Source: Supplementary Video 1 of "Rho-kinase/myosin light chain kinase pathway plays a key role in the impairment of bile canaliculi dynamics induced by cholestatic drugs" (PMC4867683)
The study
The authors culture human HepaRG liver cells and primary human hepatocytes, film their bile canaliculi (the small spaces between hepatocytes into which bile is secreted), and test how drugs linked to cholestasis affect them and whether Rho-kinase and myosin light chain kinase are involved.

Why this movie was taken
It is the untreated HepaRG recording, the baseline for the drug-treated movies. The differentiated cultures hold hepatocyte-like and progenitor/primitive biliary-like cells in equal proportions. Imaging is phase contrast, with no fluorescent marker; the paper's methods treat bright objects of suitable shape and area as bile canaliculi. The paper distinguishes wide saccular canaliculi from narrower tubular ones that branch from them. A small white box at the top of the field is enlarged in the inset at upper right. One image per minute for 4 h at 37 °C with CO2, played at 600x; no clock is printed. Scale bar 50 µm.

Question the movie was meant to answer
What, if anything, do the bile canaliculi of untreated HepaRG cells do over 4 h, in size, shape and brightness?

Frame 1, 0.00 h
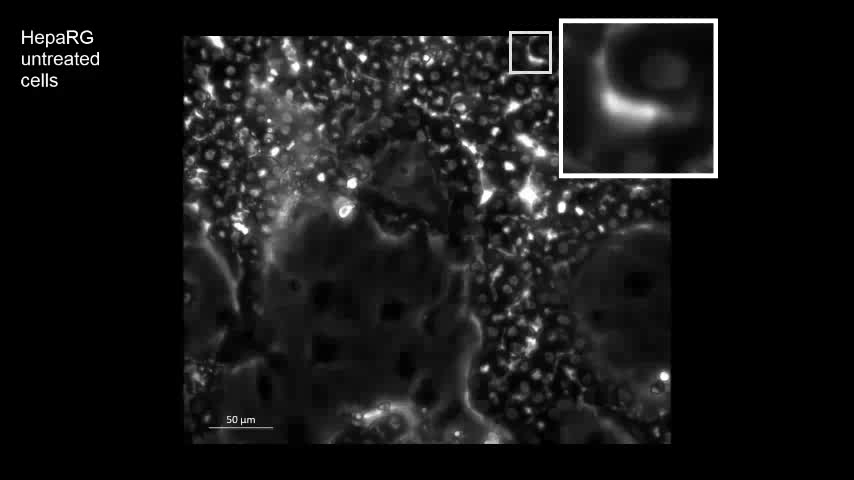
Differentiated HepaRG cells have sorted into two populations here. Hepatocyte-like cells, with small round nuclei, pack into dense islands, while the broad, dim, flat areas between them are probably the progenitor or primitive biliary-like cells. Within the islands, neighbouring hepatocytes enclose bile canaliculi, seen in phase contrast as bright spaces along their shared borders. Some are wide and saccular, including angular ones where several cells seem to meet, and others are thin and tubular. Not every bright spot need be a lumen, since rounded or dead cells also look bright.

From other work, tight junctions seal these lumens, and apical transporters such as BSEP and MRP2 pump bile salts and other solutes into them, drawing in water. A pericanalicular actomyosin belt can squeeze the lumen: MLCK phosphorylates myosin light chain, while Rho-kinase mainly restrains the phosphatase that reverses this. Lumen size should therefore reflect secretion, outflow and wall tension together.

This untreated recording asks whether that balance is static or rhythmic before cholestatic drugs disturb it. At the start, canaliculi are open to differing degrees. The enlarged one is a bright crescent curving around one hepatocyte, widest along one side and tapering to thin arms, so its lumen is open there and probably narrower beyond. One frame cannot show whether it is filling, emptying or steady.

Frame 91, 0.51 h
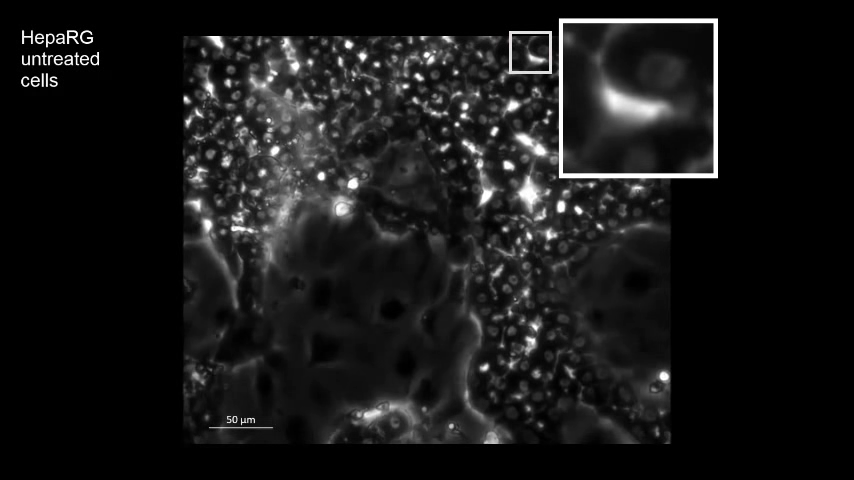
The enlarged canaliculus widens modestly and then eases back, so its lumen probably gains a little fluid before secretion and outflow come close to balance. Its bright body thickens from a curved crescent into a broader wedge, growing by roughly a tenth up to about 0.33 h and losing about half of that gain by 0.51 h. The outer border bulges away from the enclosed hepatocyte while the arm running up that cell's side narrows and dims, so some fluid may have shifted from the arm into the body rather than being newly secreted. Local relaxation of the actomyosin belt could permit this.

The large saccular lumens nearby, including the star-shaped one, barely change, so canaliculi in one island are not moving in step. Near the opposite edge of the field, a bright structure curls into a hook, opens to an arc and then flattens within about ten minutes; it may be a canaliculus remodelling or a mobile cell. No complete contraction–dilation cycle is evident yet.

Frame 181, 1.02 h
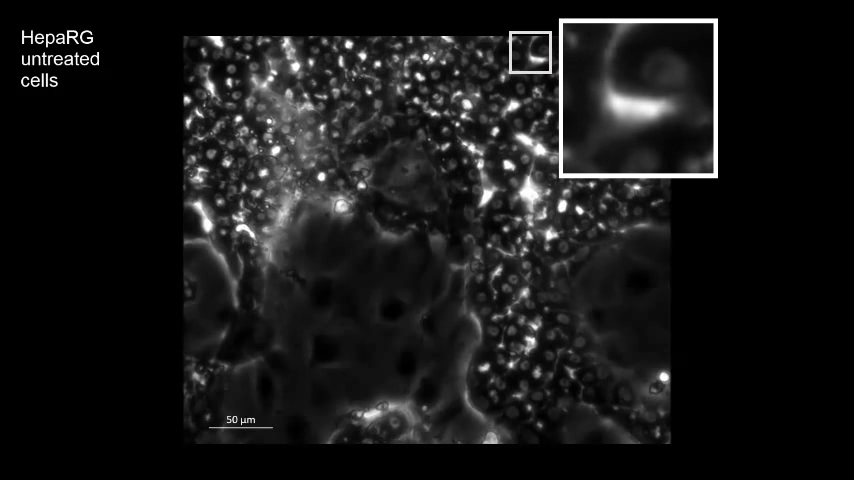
The enlarged canaliculus mainly reshapes over this half hour, with little sign of net filling or emptying. Its body levels out beneath the hepatocyte and becomes slightly slimmer, while the arm along that cell's side loses its kink and is a smoother, more continuous bright band by 1.02 h. The change is gradual, without an abrupt squeeze. The arm's recovery after its earlier narrowing fits fluid moving back from the body, or local easing of wall tension, but neighbouring cells shifting their borders could look similar. Myosin activity itself is not visible here.

The star-shaped lumen stays open and nearly unchanged, so any secretion there is probably balanced by outflow or wall resistance. A smaller three-pointed lumen between the star and the flat area does change: it enlarges steadily by more than a quarter, which suggests that its secretion now exceeds its drainage. Across the field, the structure that had flattened thickens and curves again. That reversal would suit a canaliculus refilling, though a motile cell remains possible. A complete contraction–dilation cycle is still not established.

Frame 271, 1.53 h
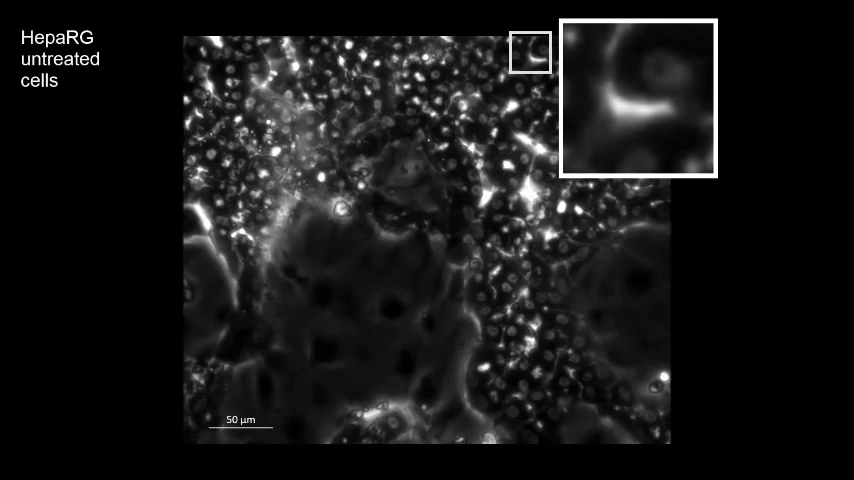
The enlarged canaliculus now constricts, its clearest loss of lumen so far. The free tip of its body draws back within about ten minutes; the body then thins, and by 1.40–1.45 h it has lost about a quarter of its area (roughly 67 to 50 µm²). By 1.53 h it is a slim curved band that is lengthening again along the hepatocyte, so the turning point has probably just passed. The link to the arm fades, but the arm farther up the cell's side brightens while the body empties and is no dimmer at the end than at 1.02 h. Some fluid may therefore have passed through the arm toward connected lumens out of view. Tightening of the actomyosin belt could drive this, but so could lower secretion or pressure from neighbouring cells. Cells across the field stay equally sharp, so a focus shift is an unlikely cause.

Together with the first half hour, this suggests one slow dilation–constriction sequence, though not yet a repeating rhythm. The star-shaped lumen keeps its size and the three-pointed one beyond it keeps enlarging, so neighbouring lumens differ even in direction. A rounded body with vesicle-like bright spots gathers against one limb of the star; it is probably a vacuolating or blebbing cell.

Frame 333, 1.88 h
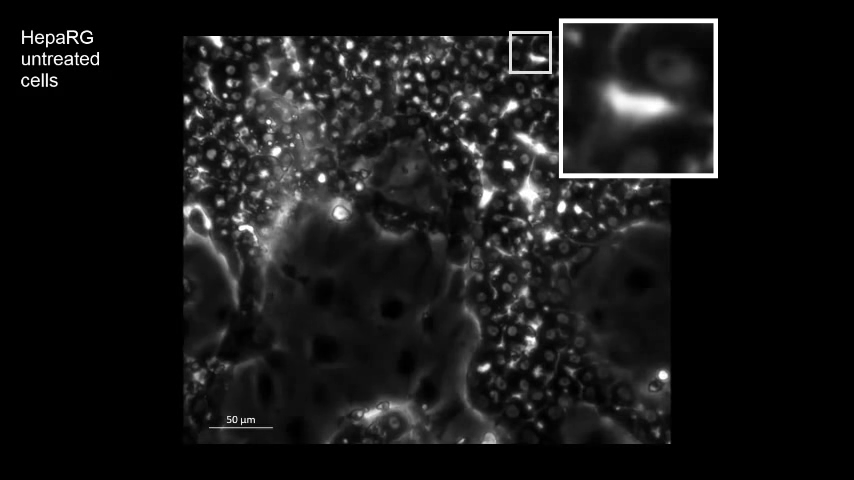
The enlarged canaliculus dilates again, so the constriction seen at about 1.4 h was reversible. Its body thickens and brightens progressively over about twenty minutes, from a slim curved band to a full wedge with a pointed tip, regaining about a third in area and slightly exceeding its size before the constriction. The lumen has probably returned to net filling as the actomyosin belt relaxes, secretion outpaces drainage, or both. The arm along the hepatocyte dims and thins further, almost parting from the body, so some fluid may have shifted from it, or a narrowed junction may be holding fluid in the body.

This lumen has now widened, narrowed and widened again, which suggests slow alternation, though one repeat does not establish a regular period. The star-shaped lumen shrinks slightly beside the vesicle-filled body, while neighbouring saccular lumens remain open. Near the opposite edge, the changeable bright structure bends from an arc into a hook. A separate bright streak, bordering a flat cell nearby, opens within about five minutes into a loop around a dark oval. That streak is more likely a cell edge lifting or parting than a canaliculus emptying.

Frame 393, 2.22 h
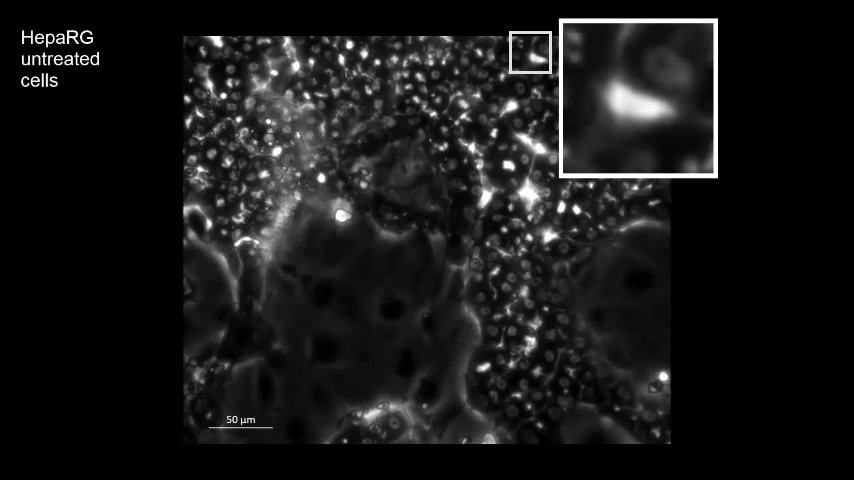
The enlarged canaliculus keeps dilating, with a brief pause, so the refilling seen by 1.88 h has not turned back into constriction. Its lumen deepens from about 7 to 8 µm, mostly where it meets the arm, and tapers to a point beneath the hepatocyte, making a broad triangular wedge. The upper arm brightens briefly around 2.1 h and fades again, while its link to the body stays thin and dim. A narrowed connection may therefore be holding fluid in a body whose wall has relaxed, while secretion continues.

A compact saccular lumen beside the star behaves in the opposite way: it loses about a fifth of its area within roughly six minutes near 2.0 h and stays smaller. Such a quick step would suit a local contraction or the opening of an outlet, and it shows that saccular lumens can also narrow. The star changes little, while the three-pointed lumen goes on enlarging. Near the opposite edge, the hooked structure holds its bend until about 2.15 h, then opens into a shallow arc as one end swings roughly 10 µm within minutes. Emptying alone should not displace a canaliculus that way, so a motile cell or moving cell edge is now more likely.

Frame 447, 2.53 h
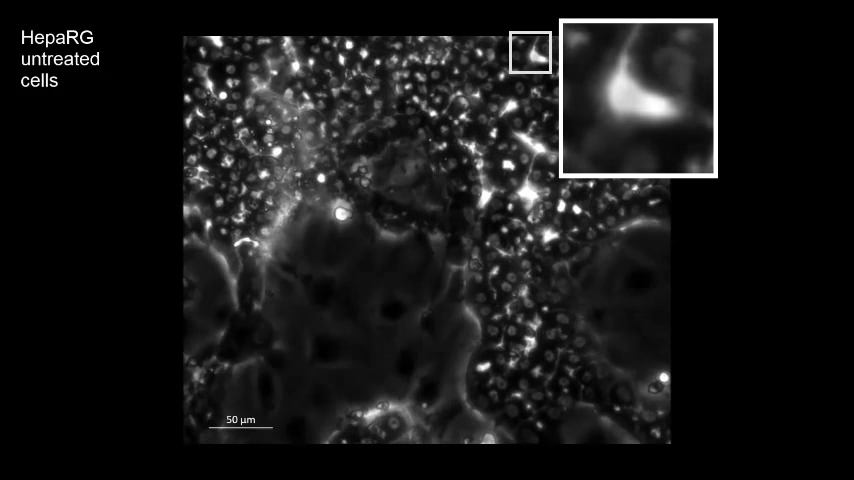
The enlarged canaliculus fills quickly and reopens toward its arm, so its lumen is clearly gaining fluid. Its area rises by about 40% and its deepest part reaches roughly 12 µm, with most of the gain around 2.35–2.40 h and again just after 2.50 h. The junction broadens into a funnel, turning the wedge into a boot shape. The arm brightens from about 2.3 h, is strongest near 2.38 h and has dimmed again by 2.50 h, although a thin thread still joins it to the body at 2.53 h. Because arm and body gain together, simple transfer between them is unlikely. Continued secretion against a relaxed wall, or inflow from connected lumens through the arm, fits better. My earlier idea that a narrowed junction holds fluid in the body now looks weaker, since the body fills as the junction widens. Cells elsewhere keep the same sharpness, so a change of focus is not a likely source of the arm's brief brightening, although local tilting of the cells could contribute.

The star-shaped and neighbouring saccular lumens remain open and steady. Near the opposite edge, the mobile structure bends back into a steep hook by about 2.3 h and gradually reopens into an arc; such rapid, reversible swings further favour a motile cell or cell edge over canalicular filling.

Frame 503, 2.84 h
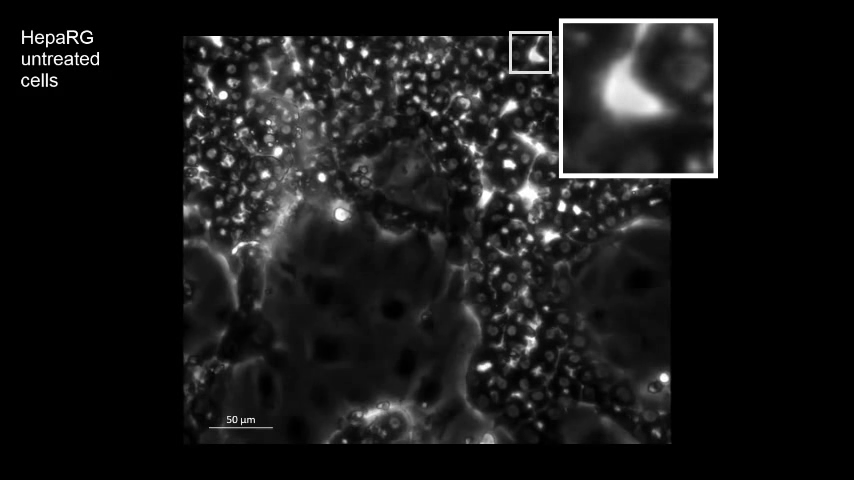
The enlarged canaliculus completes its filling at about 2.63 h, when its body reaches roughly 125 µm², two and a half times its narrowest area. It then eases slightly and levels off, so secretion and outflow probably come close to balance. Its body gathers from a boot into a compact triangle: the toe beneath the hepatocyte draws in while the part nearer the arm stays deep and its outer border remains bulged. This uneven change suggests that wall tension differs along one lumen, perhaps through local actomyosin activity, although the hepatocyte pressing against it could do the same.

The arm flickers instead of opening steadily. It is bright near 2.57 h, faint by 2.7 h and bright again near 2.84 h, making three such pulses since 2.3 h, some 10–15 minutes apart. The body does not shrink in step, so the tubular branch may be filling and emptying partly independently, through a source out of view. The hepatocyte's nucleus begins to move away from the swollen lumen.

There is no second constriction yet. The star-shaped lumen is steady and the three-pointed one still slowly enlarges, while the mobile structure near the opposite edge keeps bending, still favouring a motile cell or cell edge.

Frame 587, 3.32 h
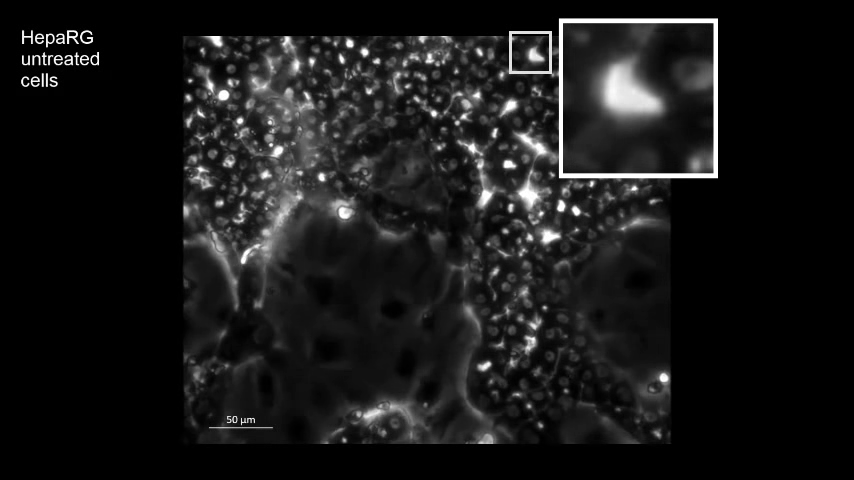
The enlarged canaliculus holds its plateau until about 3.1 h and then starts to lose lumen, so outflow or wall tension now slightly exceeds filling. Its pointed tip beneath the hepatocyte stretches slightly until about 3.0 h, then draws back to a blunt end by 3.32 h, and the body loses about a tenth of its area. Its depth stays near 12 µm, so the lumen shortens without thinning; at 1.53 h the body itself had thinned. The arm brightens once more near 3.0 h, then fades to a faint band and nearly loses its link to the body. Because body and arm decline together, fluid is probably leaving this stretch of lumen, not just being pushed from its ends into the middle. Uneven actomyosin tension could do this, but the hepatocyte's nucleus keeps moving away, so cell movement may contribute.

The star-shaped lumen is slightly smaller and the three-pointed one still larger. Near the opposite edge, the mobile structure swings into a steep hook by 3.00 h, flattens by 3.16 h and tilts again by 3.32 h, faster than the lumen changes and still best explained by a motile cell or cell edge.

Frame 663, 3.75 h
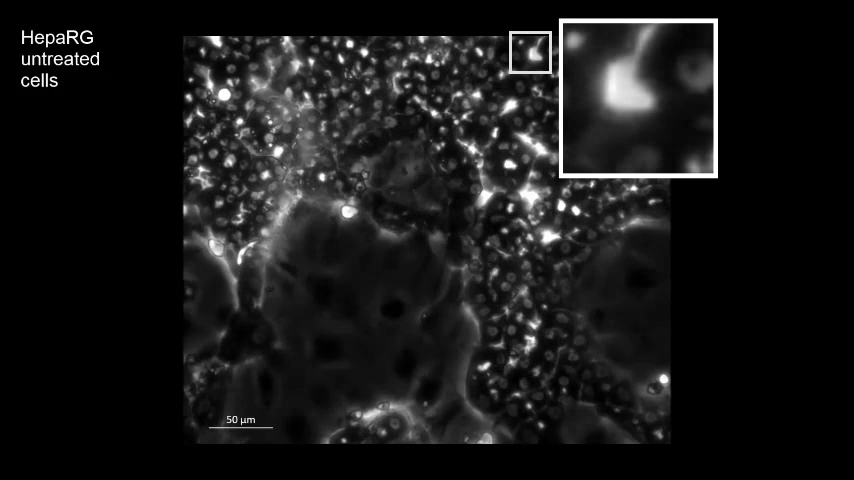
The enlarged canaliculus goes on losing lumen slowly while its arm switches between open and faint. The body gives up about another tenth of its area: the toe beneath the hepatocyte shortens gradually, and the wedge becomes a blunt L around a deeper notch, while the part nearer the arm stays deep. Local actomyosin tension may be pulling the toe in, though the hepatocyte bulging into the notch could do the same.

The arm reconnects with the body as a bright strand within about five minutes of 3.32 h, fades around 3.54–3.65 h, and is distinct again by 3.70 h. It appears within a minute or two each time and fades over several, and the body's size does not follow it. This tubular branch is therefore probably filling and draining on its own, faster than the saccular body. Cells elsewhere stay equally sharp, though a local change in height cannot be excluded.

Another small saccular lumen, beside the large flat patch, loses about a third of its area, mostly after 3.6 h, having filled steadily earlier. It is a second example of dilation followed by constriction, so the enlarged lumen is not unique. The star-shaped lumen shows little change. The mobile structure near the opposite edge keeps bending, still best explained by a motile cell or cell edge.

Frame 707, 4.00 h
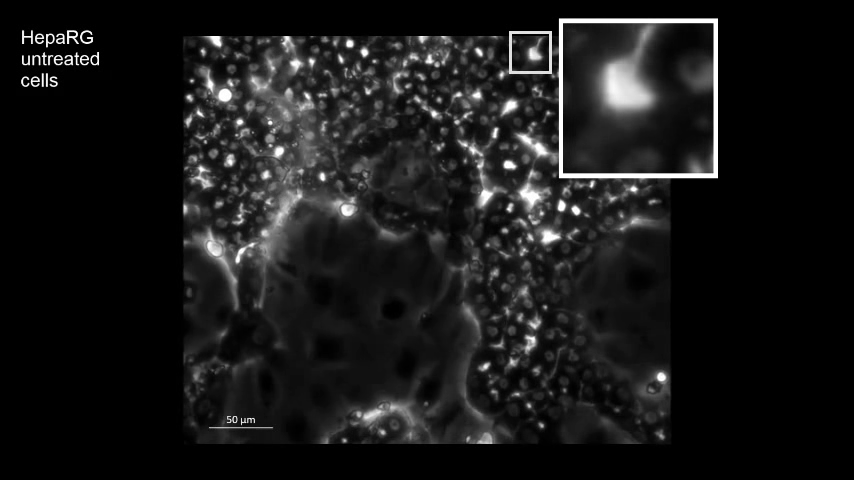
The enlarged canaliculus ends the recording still dilated, and its slow shrinkage appears to stop. Its body is smallest at about 3.88 h and recovers slightly by 4.00 h as a blunt wedge, with the toe beneath the hepatocyte no longer shortening. Since its peak at 2.63 h it has lost about a quarter of its area, much the same fraction as in the first constriction but over more than an hour and without thinning. Secretion and outflow are probably close to balanced now. The arm fades around 3.88 h and returns by 4.00 h as a thinner, straighter strand joined to the body, another pulse of the tubular branch.

Over 4 h, this lumen widened, narrowed to about 1.4 h, refilled to a broad peak at 2.63 h and then partly shrank, while from 2.3 h its arm brightened about seven times at uneven intervals of roughly 10–30 minutes. That shows repeated, reversible dynamics without drug, consistent with adjustable actomyosin tension, but not a regular rhythm or proof of the mechanism. The small lumen beside the flat patch ends about half its peak size. The star-shaped lumen stayed open, ending about a sixth smaller, while the three-pointed one has more than doubled, so canaliculi here are not synchronised.

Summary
Hepatocyte-like HepaRG cells packed in islands enclose bile canaliculi along their shared borders. From other work, transporters draw fluid into these sealed lumens, while pericanalicular actomyosin adjusts wall tension; neither is visible here. The enlarged canaliculus begins as a bright crescent (0.00 h), widens modestly, and loses about a quarter of its area between 1.02 and 1.4 h (67 to 50 µm²). It then refills to a broad wedge by 2.22 h and peaks near 125 µm² at 2.63 h. After a plateau to about 3.1 h its toe shortens and it slowly loses about a quarter of its peak area by 3.88 h, ending as a blunt wedge that is still larger than at the start. From 2.3 h its arm brightens and fades about seven times, 10–30 minutes apart, without the body following, so the tubular branch probably fills and empties partly independently. Other lumens change in their own ways: a three-pointed one more than doubles, a small one beside the flat patch fills until about 3 h and then halves, a compact one shrinks by a fifth in minutes near 2.0 h, and the star-shaped one stays open, ending about a sixth smaller.

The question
Largely answered. Untreated canaliculi change size and shape reversibly without drug: the enlarged lumen goes through dilation, constriction, a larger dilation and a slower partial constriction, passing from crescent to band to compact wedge, while its arm pulses. This repeats but is irregular, and neighbouring lumens are not in step. It agrees with a separate HepaRG time-lapse, in which untreated canaliculi gradually repeated constriction and dilation (PMC8272035). The body looks brighter when wide, but phase brightness also depends on depth, so it does not measure bile content. Sharpness across the field is steady, so focus is not the likely cause, although local height changes remain possible. The movie cannot identify Rho-kinase or MLCK as the cause.

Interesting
The hepatocyte's nucleus ends several micrometres farther from the dilated lumen, moving mainly between about 2.3 and 3.3 h, during and after the lumen's fastest filling. Lumen pressure might displace it, or the cell may simply move. In drug-dilated HepaRG canaliculi, swollen lumens pressed on neighbouring nuclei (PMC8272035). I am fairly sure of the shift, unsure of the cause. Tracking labelled membranes and nuclei in 3D would test which moves first.

The tubular arm pulses within minutes while the saccular body changes over an hour. A narrow tube needs little fluid or wall movement to open or close, which might explain its speed. Confidence is moderate for the pulses and low for the reason, because one branch was followed. Live myosin imaging with all canaliculi segmented would test this.

The star-shaped lumen changes little here, yet the chlorpromazine recording appears to start from this same field, and there the star loses about half its bright area within roughly 20 minutes. Large lumens can therefore collapse, so their steadiness here probably reflects a balance of filling, outflow and tension and not a rigid wall.

A bright hooked structure beside an island bends repeatedly, sometimes within minutes. It is no longer at its place when the chlorpromazine recording begins, although the surrounding lumens are, so it is more likely a motile cell or cell edge than a canaliculus, with moderate confidence. Labelling progenitor-like cells and a canalicular membrane marker such as MRP2 would identify it.

